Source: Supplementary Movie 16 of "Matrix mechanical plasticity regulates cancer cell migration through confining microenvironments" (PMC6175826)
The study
The authors embed human breast cancer cells (MDA-MB-231) in nanoporous hydrogels made of alginate and reconstituted basement membrane matrix. The gels differ in mechanical plasticity (how permanently they deform under force) at similar stiffness. They film the cells and test what matrix plasticity and force-generating pathways do in cell movement.

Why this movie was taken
It is one of a set of close-ups comparing vehicle and inhibitors in the high plasticity gel. Here the gel contains the myosin II inhibitor blebbistatin (50 µM in the methods); the medium contains serum and EGF. Red is RFP-LifeAct, which labels F-actin. White lines are tracks of cell centroids, drawn by software and already visible in the first frame; the thin grid is also an overlay. Single panel, 3D rendering of a confocal stack spanning 40 µm, one frame every 20 min for 16 h, with a printed clock. Scale bar 30 µm. The last frame shows tracks without red signal; the supplied text does not explain this.

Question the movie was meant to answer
How do the cells behave, in shape and position, in this gel when myosin II is inhibited?

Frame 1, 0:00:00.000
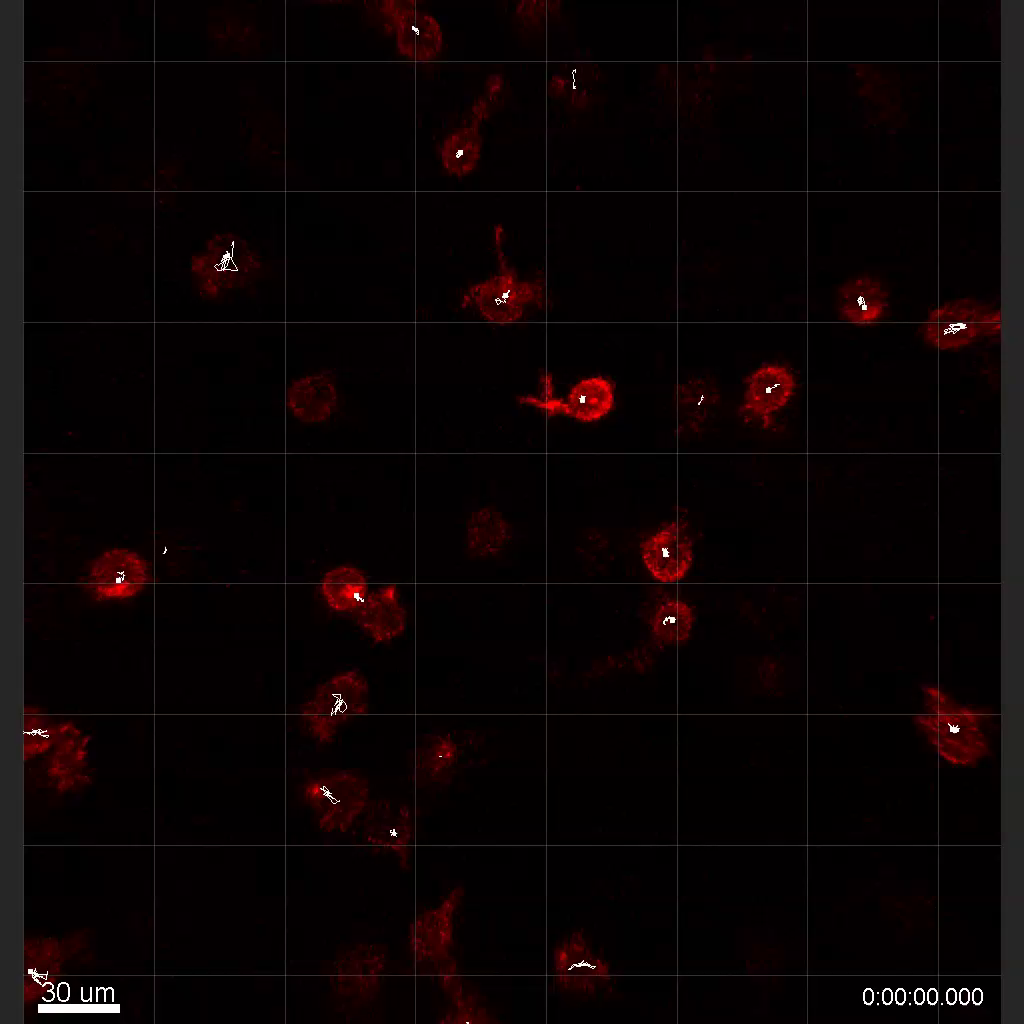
These breast cancer cells sit in an alginate and basement-membrane gel whose nanometre-scale pores are far too small for a cell body to pass through, so to move, a cell must degrade the matrix or force open a path. Actin polymerization can push out protrusions. Myosin II normally pulls on actin filaments, tensing the cortex, loading adhesions and drawing the cell body forward. In a highly plastic gel, space opened by such forces should stay open. Blebbistatin blocks myosin II motor activity, so the movie asks what the cells can still do when polymerization continues without normal contractility.

The drug is already in the gel, so this frame is no untreated baseline. Most cells are rounded, about 15–20 µm across, and LifeAct marks an F-actin-rich rim around a dimmer interior in several of them. Some nevertheless extend processes: the brightest cell has a forked, actin-rich protrusion about a cell diameter long, and others carry a single thin extension. Protrusions therefore exist with the inhibitor present, although some may predate it. The pre-drawn centroid tracks, if they span the whole recording, are mostly shorter than one cell diameter, forecasting little net migration. Whether the protrusions are dynamic cannot be judged yet.

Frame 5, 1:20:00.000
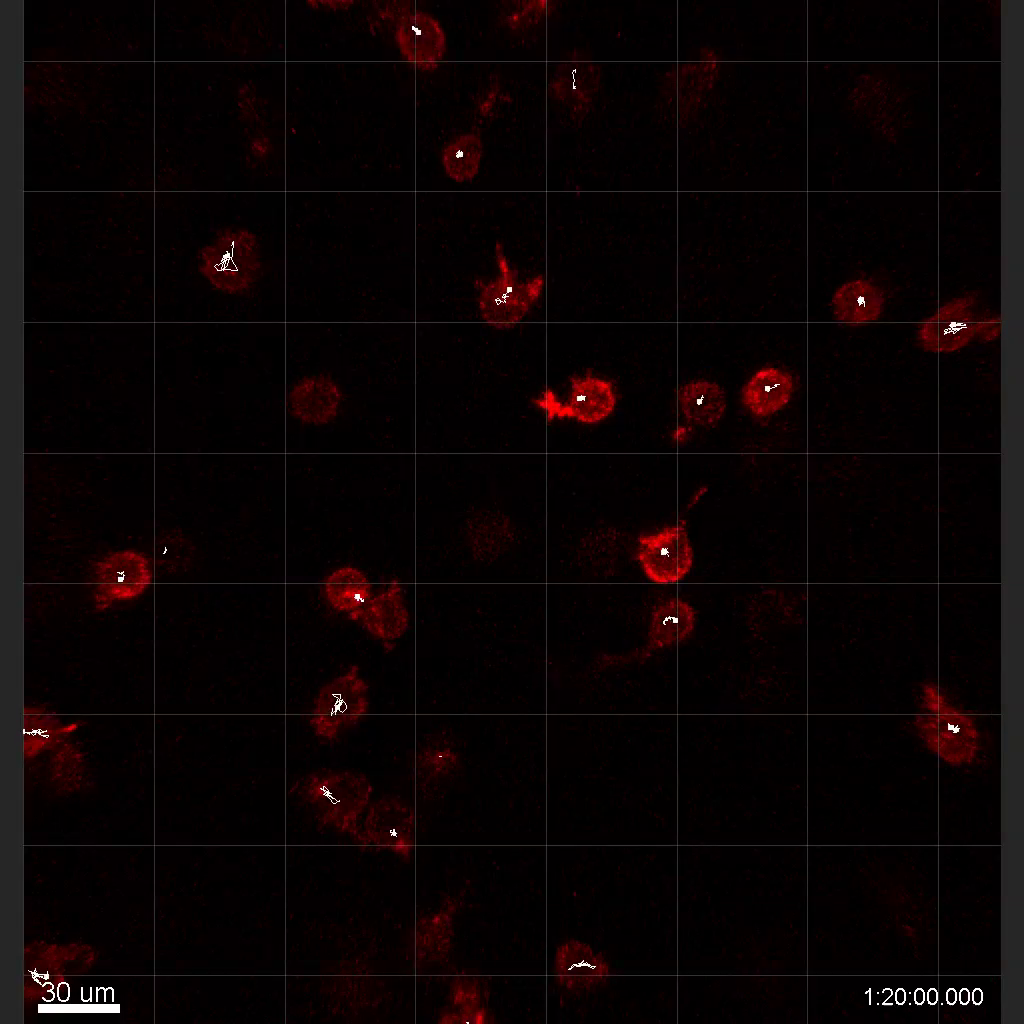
With myosin II inhibited, the cells still remodel their protrusions, but their bodies barely move. This settles the open question: the protrusions are dynamic, not just leftovers from before the drug. One rounded cell near the middle, which began with only a fuzzy actin-rich edge, extends a thin process that lengthens from about 4 µm to nearly 20 µm in 80 minutes, while F-actin builds up in the cortex on that side. Polymerization probably drives this growth, since pushing on the matrix does not require myosin contraction.

Other cells withdraw. The brightest cell's forked protrusion shortens by about a quarter and thickens into a stubby, actin-dense mass, and a neighbour's straight spike, about 18 µm long at the start, draws in to about 12 µm. With myosin II blocked, retraction may reflect actin disassembly, membrane tension or residual motor activity; these images cannot separate them.

Neither extension nor withdrawal visibly carries these cell bodies along, consistent with protrusion being uncoupled from forward traction, though 80 minutes is short and this movie holds no vehicle control.

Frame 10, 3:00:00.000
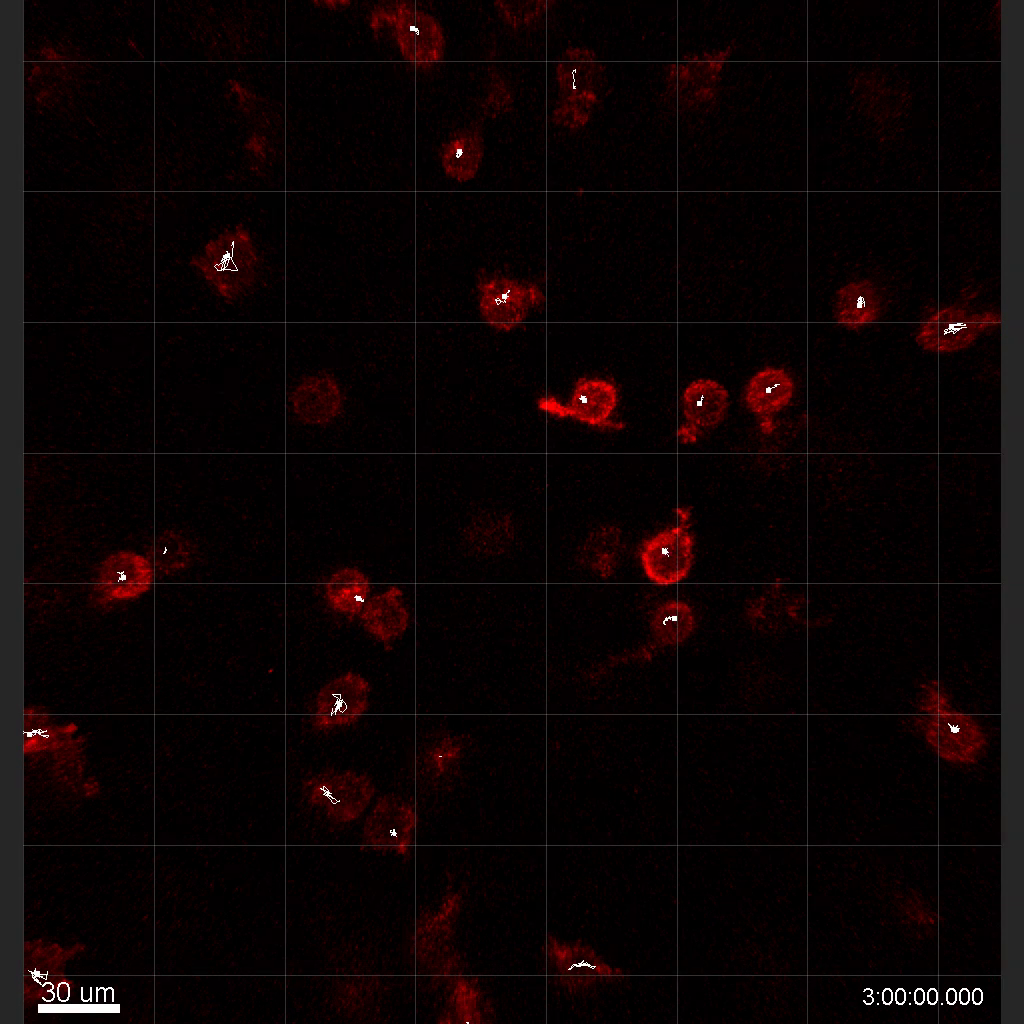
With myosin II blocked, the cells keep cycling through protrusion and withdrawal without moving their bodies into the space being probed. The thin process that grew earlier from the cell near the middle loses about half its length within 20 minutes, then holds at roughly 10–12 µm until 3:00 as a thicker, beaded, actin-rich process, while the body stays put. Its collapse is thus partial: something, perhaps new assembly or adhesion, holds what remains. A neighbour's spike, about 12 µm long, is gone within 20 minutes; F-actin briefly concentrates at its base, then fades. Such quick loss probably combines actin disassembly with membrane tension, though residual contractility remains possible.

New growth appears elsewhere. The brightest cell keeps its main protrusion, now smoother and slimmer, and from about 2:20 sends a fine extension along its opposite side. The cell two positions along adds a small stub, and one rounded cell near the lower edge becomes spindle-shaped by 3:00. Even this cell stretches in place. Protrusion evidently does not suffice to move the body here, perhaps because these cells cannot anchor, pull or widen a path; the unlabelled gel cannot show which.

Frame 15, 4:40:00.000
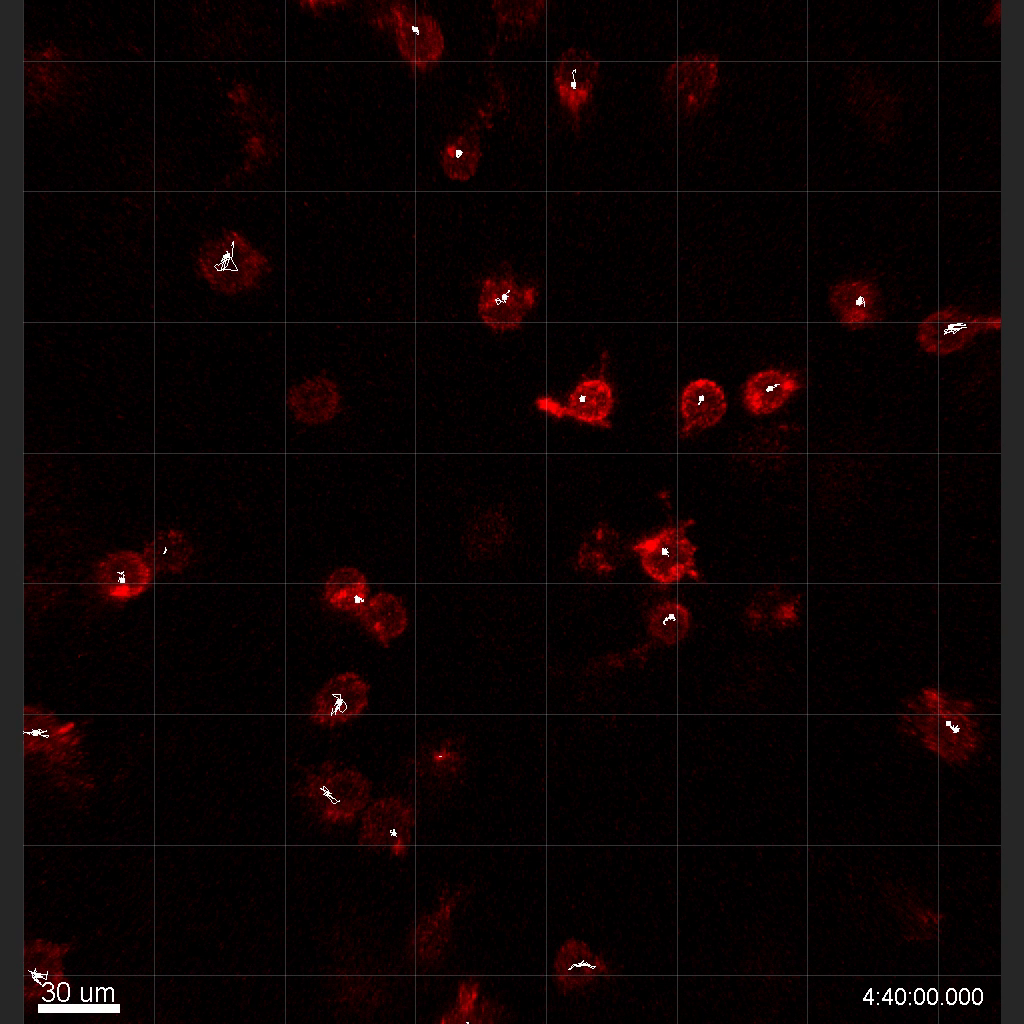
With myosin II inhibited, one cell now protrudes in several directions at once, yet goes nowhere. The cell near the middle, which had a smooth actin-rich cortex and a single stub, sprouts spikes from another side by 3:20. By 4:00 it bears several short processes plus a broad actin-dense wedge, and it remains multipolar at 4:40. Actin assembly probably escapes from one site to many: in other cells, myosin II contractility keeps the cortex tense and limits branching, so its loss would make new protrusions easier to start. Without a control, this cell's behaviour is only consistent with that.

The other cells do not commit to one direction either. The brightest cell holds its main protrusion while its fine opposite extension shortens and a new thin spike appears by 4:20. A neighbour loses its stub, then concentrates F-actin on a different flank. The spindle-shaped cell near the lower edge rounds up again, so its stretching was transient. Cell bodies still shift only by a few micrometres.

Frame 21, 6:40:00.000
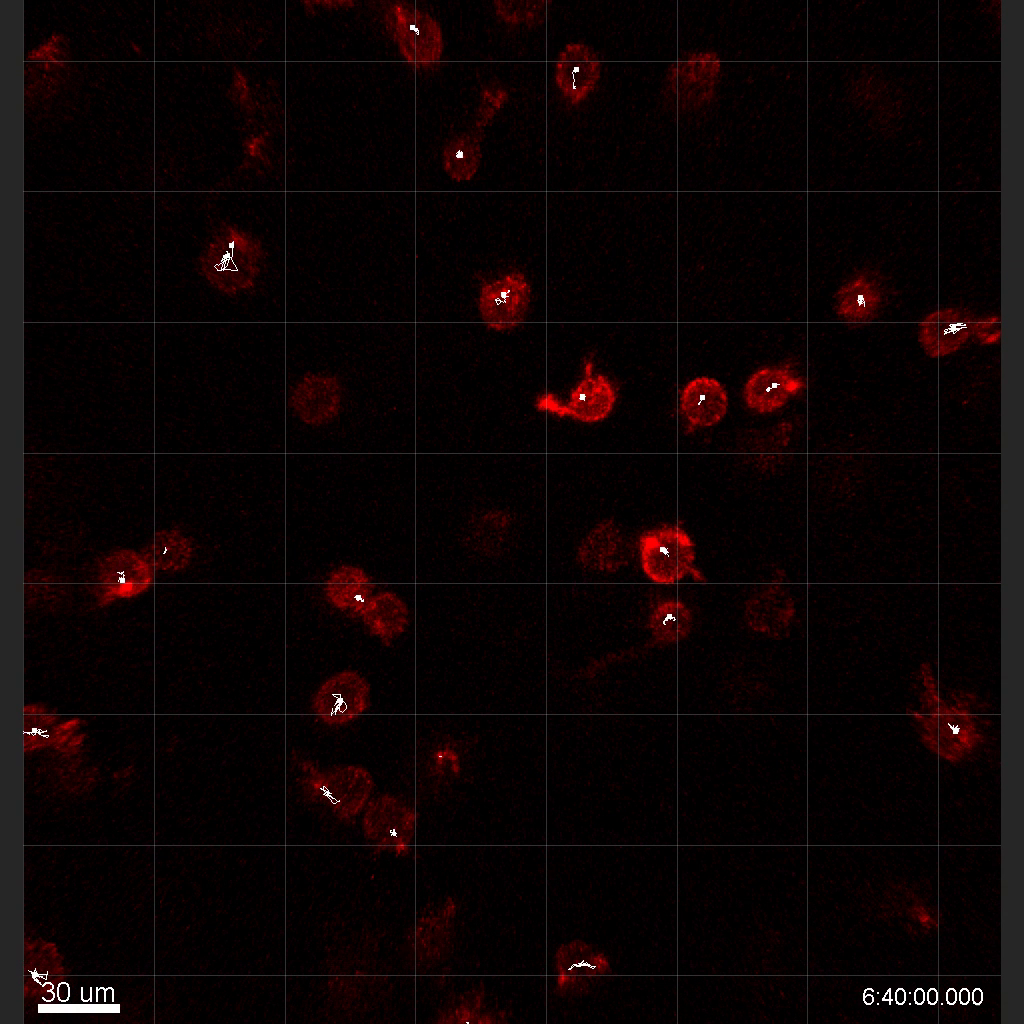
With myosin II inhibited, the multipolar cell near the middle goes back to nearly one process, so losing contractility does not lock a cell into many protrusions. Its spikes keep changing along the upper flank until about 6:00, then shorten. By 6:40 it is round again, with a thick F-actin band in the upper cortex and one short process on the opposite side. Competition between protrusions for actin or its nucleators could cause this without myosin, though membrane tension or residual motor activity could contribute.

A cell near the right edge does the reverse. It has pushed repeatedly from the same corner since 0:00; its margin there, ragged at 4:40, now narrows into one dominant extension of roughly 15 µm by 6:40, yet its body stays put. In the brightest cell, two thin spikes stand side by side at 6:00–6:20, and the spike site has moved round the cortex toward the main protrusion, so assembly probably hands over between neighbouring sites. Its main protrusion has lasted, reshaped, since the start without the body following, so short protrusion lifetime cannot be the only obstacle here. Weak traction or failure to widen a path remain likelier explanations, both still unmeasured.

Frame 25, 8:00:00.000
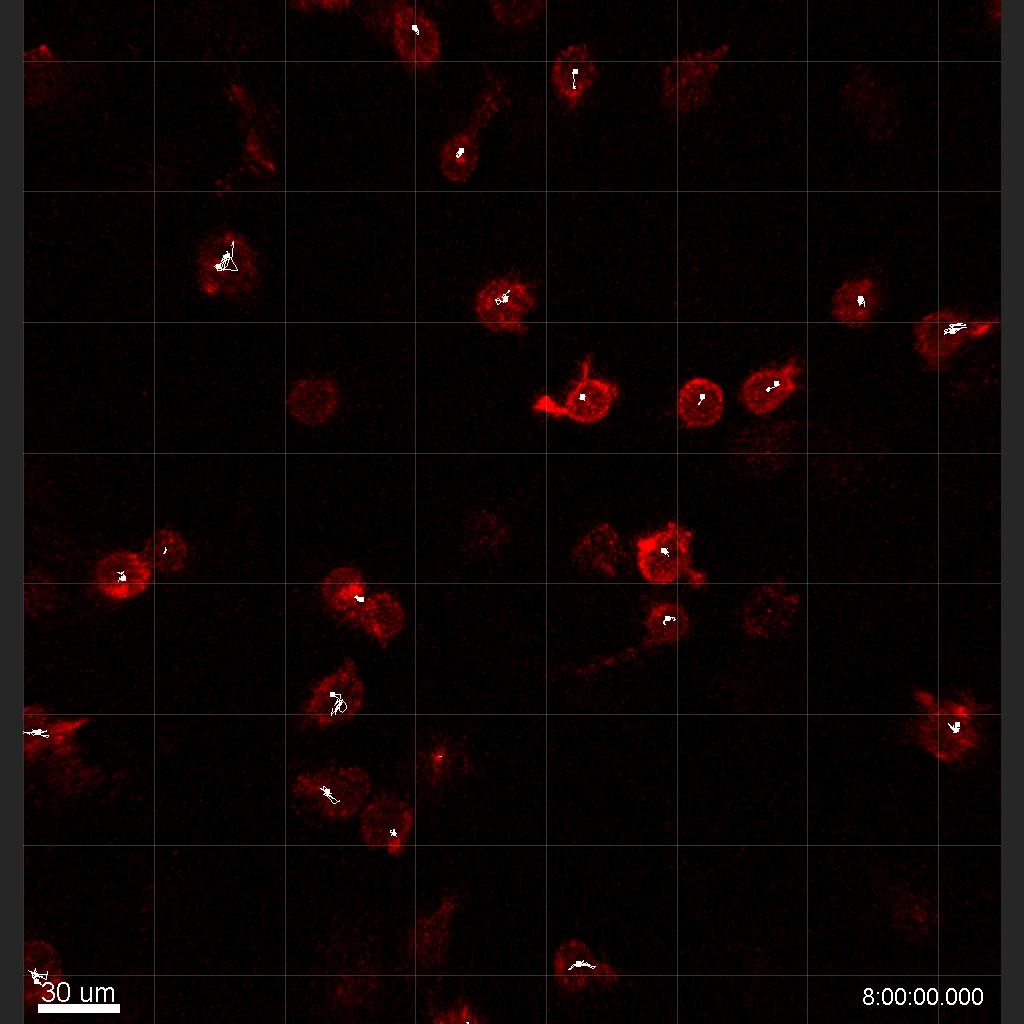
With myosin II inhibited, the cells still switch protrusion sites without advancing. The cell near the middle becomes multipolar again: spikes return along its upper flank by 7:00–7:20, its opposite process dwindles, then regrows by 7:40 with a swollen tip. Its single-process state was thus one phase of a fluctuation, which weakens the earlier idea that competition had settled on one process. The cell near the right edge loses its dominant extension and by 8:00 carries two broad, shorter ones.

Elsewhere, an oval cell becomes pointed at both ends, and one of two adjacent cells gathers F-actin on the side facing its neighbour, perhaps at a contact, though overlap in depth could mimic one. The brightest cell keeps its main protrusion, and a small cell below the multipolar one holds a faint process about 30 µm long. Neither body follows, so neither lasting nor reaching far is enough here; inadequate pulling or path-widening remains plausible.

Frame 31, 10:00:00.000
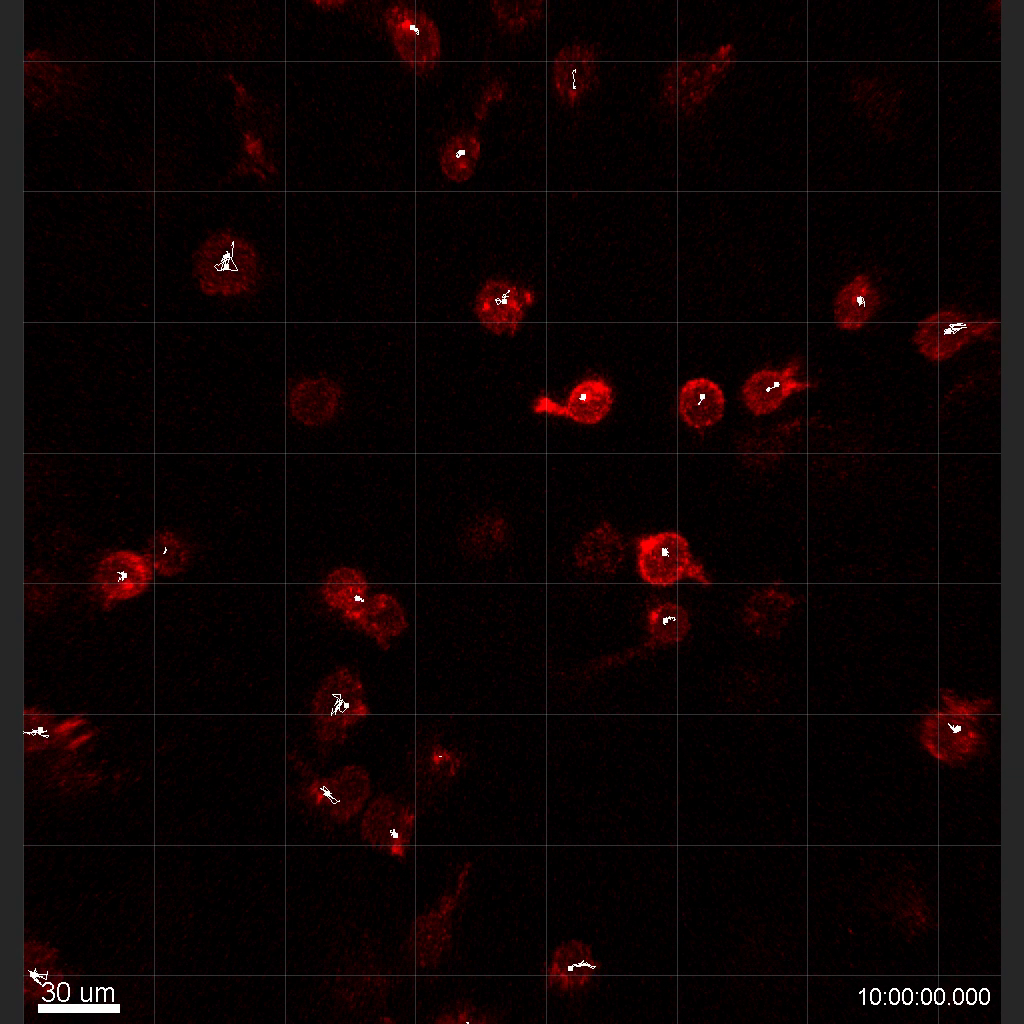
With myosin II inhibited, several cells pare back to fewer protrusions while others concentrate actin in one place. The brightest cell loses its thin side spike between about 8:20 and 9:20, while its main protrusion stays. The multipolar cell near the middle loses its upper spikes over the same period; its process on the opposite side thins, then becomes a broader-based, actin-rich wedge. The cell near the right edge keeps only one of its two broad protrusions, and an elongated cell above it withdraws the stout process it has carried since 0:00. Against this trend, the cell at the right end of the central row grows a forked protrusion from the flank it has favoured since about 4:20.

The small cell below the middle one changes inside its body: a compact F-actin spot, faintly rising by 7:00, becomes two to three times brighter than earlier by 8:40 and stays bright, on the side of its long process, while the rest of the body does not brighten. It may be a nucleation centre or collapsed cortical actin.

Reuse of a site may mean that earlier pushing left a permanent opening in this plastic gel. Lasting adhesion or local actin nucleators would explain it equally well, since neither the gel nor adhesions are labelled. No body follows its protrusion.

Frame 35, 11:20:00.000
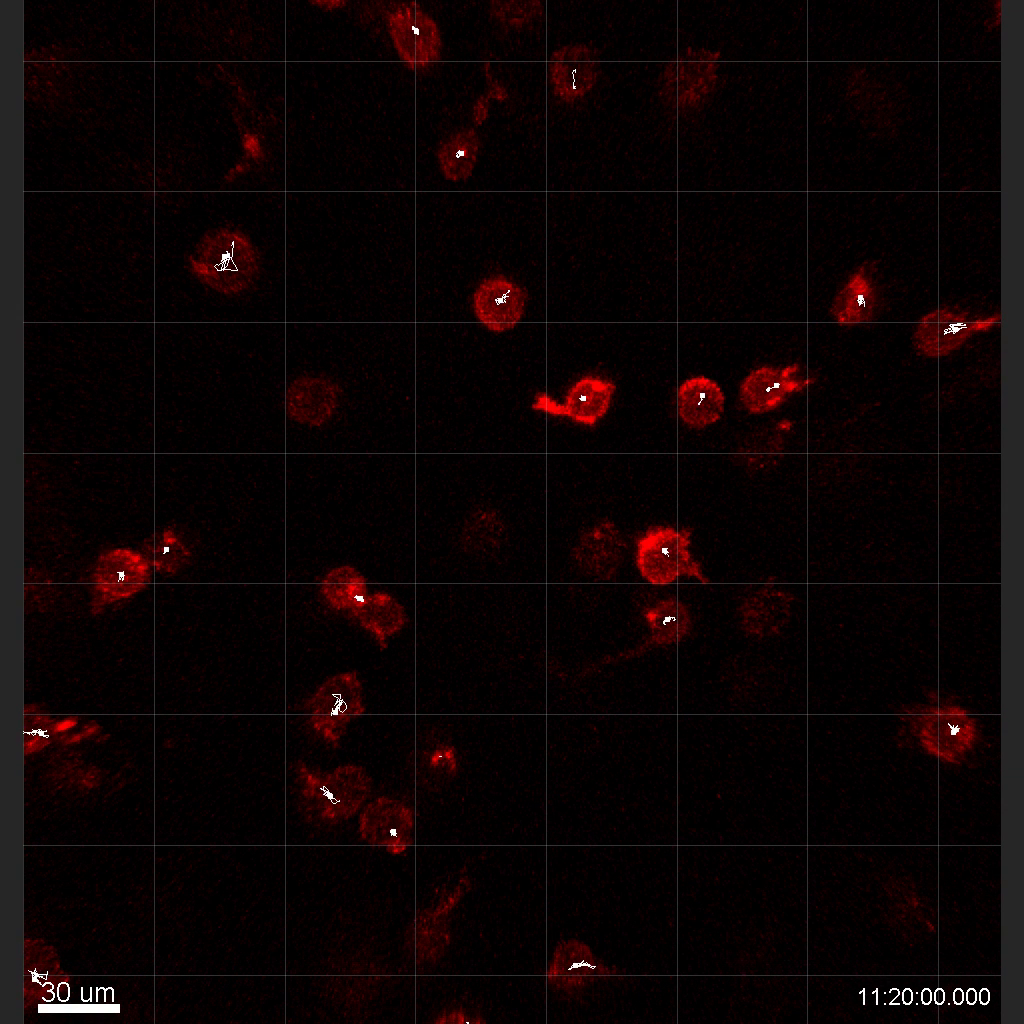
With myosin II inhibited, the middle cell's pruning proves temporary: it starts a new burst of protrusion beside the process it kept. Small spikes emerge by 10:20, fan out into several branches by 10:40, then shorten, leaving a ragged flank by 11:20. This rise and fall within about an hour suggests local bursts of actin assembly followed by disassembly, and shows that an existing process does not stop the cell from starting others nearby. The surviving process still fits site memory, but protrusion is not confined to it.

Cells elsewhere change in opposite directions. A rounded cell at the upper right extends a process of roughly 12 µm by 10:40 and has drawn most of it in by 11:20, leaving a tapered, F-actin-rich end. The elongated cell beside it regrows the stout process it lost about two hours ago, in nearly the same direction, a second case of a reused site. Another cell loses its actin-rich bumps and becomes smoothly round. The tapering cell shifts its centre very little. The brightest cell's protrusion and the small cell's long process both persist without the body following, so shape change remains uncoupled from translocation.

